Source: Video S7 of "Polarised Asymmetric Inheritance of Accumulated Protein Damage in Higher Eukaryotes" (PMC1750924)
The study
The authors express aggregation-prone, polyglutamine-expanded protein in cultured mammalian cells and ask how cells with different distributions of this protein (diffuse, a single inclusion near the centrosome called an aggresome, or multiple scattered inclusions) behave in the cell cycle. They also study patient intestine and Drosophila neuroblasts.

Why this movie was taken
It is the comparison for the HEK293 movies of cells with inclusions. The human embryonic kidney 293 cell was transiently transfected with a huntingtin exon-1 fragment carrying 119 glutamines, fused to EYFP (HDQ119-EYFP, green); it was chosen because the protein is diffuse, with no detectable aggregates at the start. Red should be histone H2B-mRFPruby, marking DNA: the methods describe this for HEK293 time-lapse, but this caption does not mention it. Live confocal imaging at 37 °C; each frame is a projection of 14 planes about 1 µm thick, one every 10 min; 11 frames, printed clock 0 to 6000 s (100 min). Single panel; no scale bar given. The paper does not identify the other bright objects in the field.

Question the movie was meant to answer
How does a cell with diffuse polyglutamine protein behave with respect to mitosis, and with what timing?

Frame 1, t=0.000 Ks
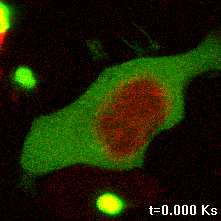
The cell is a human embryonic kidney (HEK293) cell in interphase, or at most very early prophase, with its huntingtin fragment still dispersed. HDQ119-EYFP fills the cytoplasm evenly out into the cell's extensions, and even the close-up shows no bright focus that would mark an aggresome or scattered inclusions; aggregates too small to resolve cannot be excluded. The protein is much weaker over the nucleus, which implies that the nuclear envelope still separates the two compartments. Inside, the presumed histone H2B signal is broad and mottled, with no condensed chromosomes, and the cell is still spread and attached.

Long polyglutamine tracts make this fragment prone to self-associate. From other work, cells can carry such aggregates along microtubules to the centrosome, the site that also helps organise the mitotic spindle, so an inclusion there could plausibly interfere with division. This cell supplies the comparison: the same protein, without a visible inclusion. If it enters mitosis, chromatin should condense, the envelope break down so that EYFP mixes into the nuclear space, and the cell round up, align its chromosomes and divide, typically within about an hour.

The intensely fluorescent compact bodies nearby are unidentified, perhaps inclusion-bearing or dying cells or their remnants, and lie outside this cell.

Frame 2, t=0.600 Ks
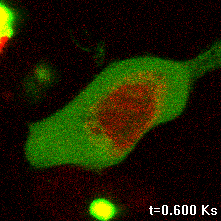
The cell is drawing in its edges while its nucleus stays closed, which fits the first stage of pre-mitotic rounding but does not yet show mitosis. Over these 10 minutes the angular corners have smoothed, the lower margin has pulled in, and the long extension has thinned where it leaves the body. In other dividing cells, active Cdk1 loosens focal adhesions at mitotic entry (PMC9106588) as the actomyosin cortex stiffens; ordinary edge retraction in a motile cell would look similar this early.

HDQ119-EYFP is still weak over the nucleus, about half its cytoplasmic level, so the envelope probably remains a barrier. The nucleus itself has hardly changed in size: its presumed H2B area is only about 5% smaller. The EYFP-poor zone has shrunk more, by roughly a fifth, and now has an uneven edge with a small EYFP-poor pocket beside it, most simply because the contracting cell has pushed cytoplasm over parts of a turned or indented nucleus. The H2B signal remains grainy, with no distinct condensed chromosomes, so late G2 or early prophase is possible but unproven.

The polyglutamine protein remains dispersed through the cytoplasm, with no visible inclusion forming. A neighbouring fluorescent body has dimmed sharply, probably by drifting out of the imaged depth or breaking up.

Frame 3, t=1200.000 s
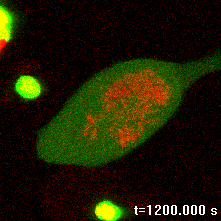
The cell has entered mitosis: its nuclear envelope has broken down within these 10 minutes and it is now in prometaphase. HDQ119-EYFP, until now held out of the nucleus, has mixed through that space, while the presumed H2B signal has gathered into brighter, separate clumps of condensed chromatin. The earlier reshaping of the nucleus and drawing-in of the edges therefore probably belonged to late G2 or prophase.

The chromosomes are not yet aligned. Most form a broad, irregular arc, with a smaller group lying apart toward the blunt end of the cell, perhaps chromosomes not yet brought in by spindle microtubules, which are unlabelled here. The margin is smoother and more oval, but the extension persists, so rounding is incomplete.

The polyglutamine protein shows no inclusion. Its cytoplasmic signal has fallen by about a quarter after holding steady over the previous 10 minutes, so bleaching is an unlikely cause; dilution into the nuclear volume, perhaps with a change in cell depth, fits better. The neighbouring body is bright again, so, if it is the same one, it had moved out of focus rather than broken up.

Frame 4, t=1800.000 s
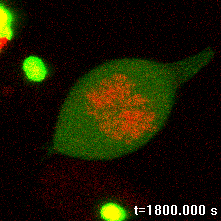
The cell is still in prometaphase, gathering its chromosomes toward the middle as it continues to round up. The small group that lay apart toward the blunt end is no longer separate; the presumed H2B signal now forms one more compact, central mass, so those chromosomes have probably been brought in by spindle microtubules and motors. Two denser lobes with ragged edges remain instead of a tight plate. An oblique view of a forming plate could also look like this, but the joined lobes and the lack of cell elongation or a furrow argue against anaphase.

The blunt end has pulled in, leaving a faint thread that is probably a retraction fibre, which in other mitotic cells keeps a rounding cell tethered. The long extension has also shortened, and its tip is now visible.

HDQ119-EYFP remains dispersed with no visible inclusion. At 10 to 20 minutes after envelope breakdown, incomplete alignment is not evidence of delay.

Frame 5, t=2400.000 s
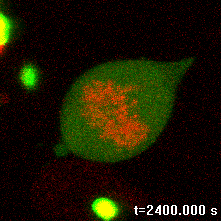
The cell is in late prometaphase, with its chromosomes drawing toward an equator but not yet packed into a tight metaphase plate. The two lobes of the presumed H2B signal have merged into a more continuous band, which lies roughly across the line joining the cell's two remaining attachment points. That suggests a bipolar spindle (unlabelled) running along this line. In other cultured cells, retraction fibres help orient the spindle this way. The band is still broad and ragged, so some chromosomes are probably still being aligned, although a tilted plate would also look wide in projection.

The cell has rounded further: its long extension is now a short taper, and a small knob sits where the thread left the blunt end, either a bleb or gathered-in cytoplasm from that tether.

HDQ119-EYFP stays dispersed, with no visible inclusion. The cell is now 20 to 30 minutes past envelope breakdown, still within an ordinary range for alignment.

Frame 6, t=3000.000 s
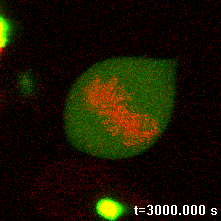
The cell is reaching metaphase: its chromosomes have been drawn into one continuous band across the equator. The presumed H2B signal has narrowed most in the middle and the gap between its lobes has filled in, leaving chromatin-poor cytoplasm on both sides where the two halves of an unlabelled bipolar spindle would lie. The ends of the band still flare into ragged tufts, which may be projecting chromosome arms, chromosomes still being aligned, or a tilted plate seen in projection. There is no sign yet of sister chromatids separating. In other cells, the spindle checkpoint holds back anaphase until every kinetochore is attached, so a few late attachments could account for the wait.

Rounding is nearly complete. The cell has taken in the knob at its blunt end, and the long taper is reduced to a corner, while the band still lies across that former axis.

HDQ119-EYFP remains dispersed, with no visible inclusion. It thins by only about a tenth over the chromosome band, probably because packed chromatin takes up space there. At 30 to 40 minutes after envelope breakdown, progress is steady and gives no clear evidence of arrest.

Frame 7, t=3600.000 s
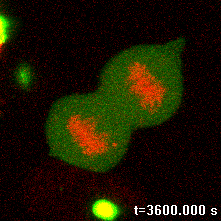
The cell has passed through anaphase and begun cytokinesis: its sister chromatids have separated, and a cleavage furrow is closing between them. In other cells, satisfying the spindle checkpoint lets the APC/C destroy securin and cyclin B, freeing separase to cut cohesin. Here the presumed H2B signal has split into two compact, roughly parallel bars of similar size, moved well apart as the cell elongated. Between them the cortex has pinched in from both sides, presumably by an actomyosin ring, though a broad cytoplasmic bridge remains. The split runs along the former attachment axis, supporting the spindle orientation inferred earlier.

One small chromatin spot sits apart on the furrow-facing side of one set; it may be a lagging chromosome or fragment, or a projecting arm.

HDQ119-EYFP is shared evenly between the halves, with no visible inclusion. Anaphase began about 30 to 50 minutes after envelope breakdown, so the diffuse protein did not block division here.

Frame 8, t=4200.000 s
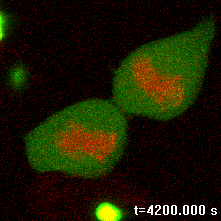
The cell is finishing cytokinesis and moving through telophase: its furrow has closed to a narrow junction, leaving two daughters of similar size. In other animal cells, the contractile ring closes around the central spindle's microtubules, leaving a midbody bridge that is cut later. Neither structure is labelled, so the cytoplasm may still be connected here.

The presumed H2B signal in each daughter has become dimmer, softer-edged and about half as large again in area, consistent with chromatin starting to decondense as Cdk1 activity stays low. Summed over each set it has not fallen, so the dimming is mostly spreading rather than bleaching, although a turn of the set could add to the area. The two sets are no longer parallel, and have turned by roughly 20 and 40 degrees, probably as the daughters re-spread. The small separate spot is no longer distinguishable; it may have joined the main mass of the daughter on the blunt-end side, where it lay, and no obvious micronucleus is visible.

Both daughters are stretching away from each other, one into a broad taper, as they begin to re-attach. HDQ119-EYFP remains diffuse in both, without a clear inclusion; it is thinner over the chromatin, but packed chromatin alone could do this, so whether nuclear envelopes have re-formed cannot be judged.

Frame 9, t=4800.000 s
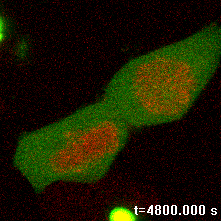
The daughters are leaving mitosis: they are flattening back onto the substrate as their nuclei begin to rebuild, 20 to 30 minutes after anaphase onset. Both have lost their rounded outlines, and angular corners and a broad extension have reappeared, as expected when adhesions re-form and cortical tension falls.

The two nuclei are not in step. In the daughter on the blunt-end side, the presumed H2B signal is still a dense, elongated mass, yet HDQ119-EYFP is now clearly weaker over it, by more than a quarter. Chromatin packing is a poor explanation, because this chromatin is looser than in anaphase while the EYFP gap is deeper. A nuclear envelope is therefore probably closing there and beginning to keep the protein out; in HeLa cells, post-mitotic pore assembly is essentially complete about 15 minutes after anaphase onset (PMC9849139). In the extension-side daughter, the chromatin has opened from a bar into a wide, pale, mottled disc. Decondensation and nuclear swelling probably contribute, but the chromatin may also have turned face-on as the cell flattened. EYFP is almost as strong over this disc as elsewhere, either because its envelope is not yet working or because cytoplasm lies above or below it.

The waist between the daughters looks wider than before. Their spreading edges probably overlap in projection; partial furrow regression cannot be excluded, so complete separation is unproven. No inclusion is visible.

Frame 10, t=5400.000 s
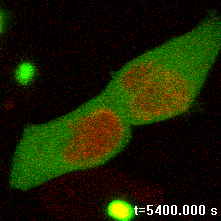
The daughters are re-forming interphase nuclei, 30 to 40 minutes after anaphase onset. In the daughter on the blunt-end side, which began to exclude HDQ119-EYFP first, the presumed H2B signal has opened from an elongated mass into a broad oval with a clearer edge, as expected when chromatin decondenses and the nucleus swells. EYFP over it has fallen further, to about 60% of the cytoplasmic level, which suggests that a resealed envelope with working pores is keeping most of it out. Its sister follows about 10 minutes behind or is partly hidden: EYFP has now weakened over its broad, uneven chromatin area too, by less than a fifth on average and mainly in two patches. Its nucleus may be lobed, or covered by cytoplasm in projection.

Both cells have spread further, lengthening away from each other, while their nuclei lie nearer the junction. The waist keeps a sharp notch on one side only; overlap of the daughters remains likely, but a persisting bridge or partial regression cannot be excluded.

The cytoplasmic HDQ119-EYFP is about a fifth brighter, perhaps because it is being confined outside the nuclei again, and no inclusion is visible in either daughter.

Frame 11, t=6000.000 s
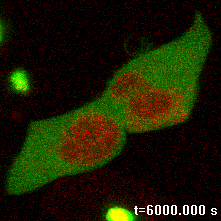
Both daughters have now re-formed nuclei that exclude HDQ119-EYFP, 40 to 50 minutes after anaphase onset. In the daughter on the blunt-end side, EYFP over the single oval nucleus is down to about half the cytoplasmic level, close to the mother's before mitosis, and the presumed H2B signal fills a broad, mottled area, as expected when pores restore the cytoplasmic barrier and chromatin decondenses.

In its sister, the two weak patches have sharpened into two EYFP-poor areas, one smaller. The H2B signal runs on between them, and EYFP stays below its cytoplasmic level there, so a single lobed nucleus with cytoplasm folded over its waist is the simplest reading; two overlapping nuclear bodies remain possible. H2B signal also reaches a far corner where EYFP is not excluded, with one small spot set apart, which could be a nuclear edge under cytoplasm or a chromosome left outside. The chromatin spot seen in anaphase is an unlikely source, because it lay on the other daughter's side of the furrow. The two nuclei hold similar total H2B signal, which argues against gross missegregation but not against loss of single chromosomes.

The daughters keep their spread, tapered shapes and one-sided notch, so final abscission remains unproven. HDQ119-EYFP has stayed diffuse throughout: this cell went from envelope breakdown to anaphase in 30 to 50 minutes, without visible arrest.

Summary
Mitosis requires a cell to dismantle its nucleus, attach its chromosomes to a bipolar spindle, separate the sister chromatids and divide its cytoplasm. At 0–600 s, this cell kept HDQ119-EYFP largely out of its closed nucleus while beginning to draw in its edges. Between 600 and 1200 s its envelope broke down: EYFP entered the nuclear space and the presumed H2B signal condensed into clumps. The cell then rounded up and gathered its chromosomes, reaching a ragged, near-metaphase band at 3000 s. By 3600 s the sister chromatids had separated into two sets of equal size and a furrow was closing, presumably after the unlabelled checkpoint machinery was satisfied. The furrow narrowed by 4200 s, and the daughters re-spread by 4800 s. EYFP exclusion began over one daughter's chromatin by 4800 s, reached the other weakly by 5400 s, and was clear in both at 6000 s, implying resealed envelopes with working transport. No inclusion became visible, though unresolved aggregates remain possible, and final abscission was not shown.

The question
This cell with diffuse polyglutamine protein entered mitosis, separated its chromatids and formed two daughters without visible arrest. Envelope breakdown to anaphase took 30–50 minutes, the uncertainty set by 10-minute sampling; nuclei excluding EYFP were visible in both daughters by 6000 s, 40–50 minutes after anaphase onset. The movie answers clearly for this one cell: 600–1200 s brackets mitotic entry, 3000–3600 s brackets anaphase, 3600–4200 s shows cytokinesis, and 4800–6000 s shows nuclear re-formation. Set beside the companion HEK293 movies, its pace is not distinctive: from the first frame with condensed chromosomes to the first with separated sets took 40 minutes here, and 40 and 50 minutes in the two cells with an aggresome. It answers only partly for the wider question. One chosen cell cannot give a typical duration, rule out subtle segregation errors, or test whether multiple inclusions cause delay, and there are no untransfected controls.

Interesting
1. One daughter has two EYFP-poor areas at 6000 s, joined by continuous H2B signal, plus a small chromatin spot at a far corner; its sister has one oval nucleus. A lobed nucleus is the simplest reading, and an aggresome-bearing HEK293 cell in a companion movie also produced a curved, two-lobed daughter nucleus that stayed in one piece. The anaphase spot at 3600 s lay on the sister's side, so it probably does not explain the lobes. Confidence: high that the daughters differ, moderate on a lobed nucleus, low on the corner spot. Test: inspect the individual optical planes, then image lamin and centromere markers faster in many cells, with a short-polyglutamine control.

2. The cell divided along its former attachment axis, and the daughters re-extended roughly along it. Retraction fibres may have carried a memory of orientation; in other cells, edge retraction during rounding correlates with the spindle axis (PMC4910015). Confidence: high on alignment, low on mechanism. Test: label spindle and membrane, then use micropatterns or laser-cut fibres.

3. HDQ119-EYFP is excluded from nuclei before mitosis and again afterward, but in the companion O23 cell the shorter diffuse fragment, EGFP-HDQ74, fills the nucleus apart from nucleolus-like gaps. Active export through the huntingtin N-terminus, which uses CRM1 in other work (PMC11753208), or slow entry of large or oligomeric protein could explain exclusion; construct, repeat length or cell type could explain the difference. Confidence: high on exclusion, low on cause. Test: express both constructs in both cell types, with leptomycin B, N-terminal mutants, and fluorescence correlation spectroscopy to estimate oligomer size.

